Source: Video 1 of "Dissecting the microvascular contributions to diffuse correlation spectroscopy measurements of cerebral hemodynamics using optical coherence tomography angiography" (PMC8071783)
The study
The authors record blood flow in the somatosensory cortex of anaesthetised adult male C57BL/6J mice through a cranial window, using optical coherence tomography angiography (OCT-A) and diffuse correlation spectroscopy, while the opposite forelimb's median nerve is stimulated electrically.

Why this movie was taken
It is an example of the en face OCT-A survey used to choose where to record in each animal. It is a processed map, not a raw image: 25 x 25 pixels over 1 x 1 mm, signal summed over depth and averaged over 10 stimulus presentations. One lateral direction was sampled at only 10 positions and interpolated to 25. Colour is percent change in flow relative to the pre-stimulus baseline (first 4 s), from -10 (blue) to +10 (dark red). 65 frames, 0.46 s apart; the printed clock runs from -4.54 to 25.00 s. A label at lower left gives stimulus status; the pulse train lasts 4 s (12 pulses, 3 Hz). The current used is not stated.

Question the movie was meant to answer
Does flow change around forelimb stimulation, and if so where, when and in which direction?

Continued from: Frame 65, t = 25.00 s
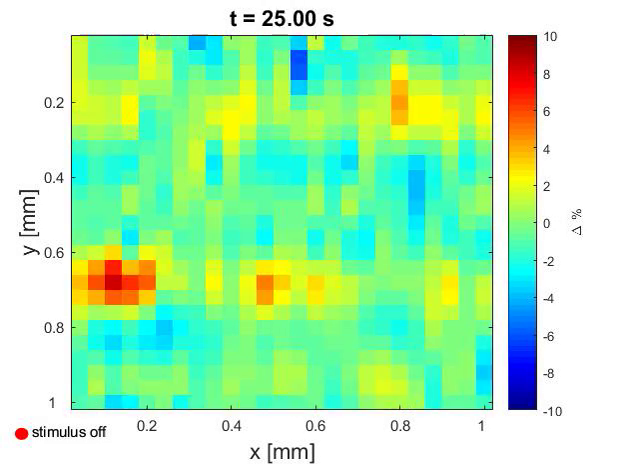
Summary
In neurovascular coupling, forelimb input excites somatosensory cortex. Active neurons and astrocytes then release dilator signals, arteriolar smooth muscle relaxes and local flow rises. Before stimulation, flow mostly stayed within 2 to 3% of baseline, apart from a transient edge strip, though the later responding territories already averaged about 3% high at -0.38 s.

The strongest territory clearly exceeded that level by 1.5 s and reached the +10% display limit by 2.85 s. A neighbouring territory rose at about the same time but only to about 7%, and a third stayed weaker. After the 4 s train, the strongest territory fell to about 7% at 6.08 s and was near baseline by 7.92 s, as expected if arteriolar tone returned.

A slower decrease overlapped this rise. Two main dips, a shallower one between them and the border opposite the variable band began falling by about 4 s. The main dips reached the -10% limit at 4.69 s; all held a plateau to about 15 s and were half recovered by about 20 to 22 s. Lasting constriction is a candidate; drift or systemic change is another. By 25.00 s most tissue was near baseline, but flow in the strongest evoked territory had climbed again to 8 to 9%.

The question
Partly. Flow changed around stimulation in both directions. It rose in two patches, and weakly in a third, strongest between 2.85 and 5.2 s, and the rise was largely gone by 7.92 s. It fell in neighbouring and more distant tissue from late in the train: over 8 to 15 s about two thirds of the field averaged more than 1% low, with a median near -2%. It had mostly recovered by 25.00 s. The timing of the rise supports an evoked response.

Causation is less secure because there is no unstimulated control, a smaller rise preceded onset, the late rise nearly matches the visible evoked peak, and the display limits hide true extremes. All three rising patches centre on one sampled line, so the extent of hyperaemia across lines is poorly known. Depth summation hides vessel type.

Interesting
First, the late rise fills the strongest evoked territory, with a weaker rise in its neighbour, building from about 17.6 s. The two flicker together from frame to frame while the dips tend to flicker the other way. A reactive arteriole with recurrent vasomotion could explain the slow rise, but motion of that line could explain the fast swings. Confidence is high in the overlap, low in the cause. Unstimulated recordings and single-trial maps would test it.

Second, the dips and the opposite border share one time course: they fall by about 4 to 5 s, plateau and recover together. That argues against a single faulty line or an isolated edge effect, and points to one common slow cause of uneven strength. Sensory stimulation can make arterioles dilate and then constrict, and neuropeptide Y acting on Y1 receptors can drive cortical arteriolar constriction (PMC4933561), but a systemic fall, drift or altered shadowing beneath surface vessels could also act. Confidence in constriction is moderate to low. Two-photon measurement of arteriole diameter and red-cell speed, with Y1 receptor blockade and blood-pressure recording, would test it.

Third, two adjacent narrow spots near the variable border sit mostly on opposite sides of baseline from late stimulation onward, one high and one low, yet tend to fluctuate in the same direction. A vessel may have shifted sideways by about one map point as the tissue moved or vessels dilated, with line-wide motion on top. Confidence is moderate. Densely sampled, motion-registered angiograms that track its centreline would test it.

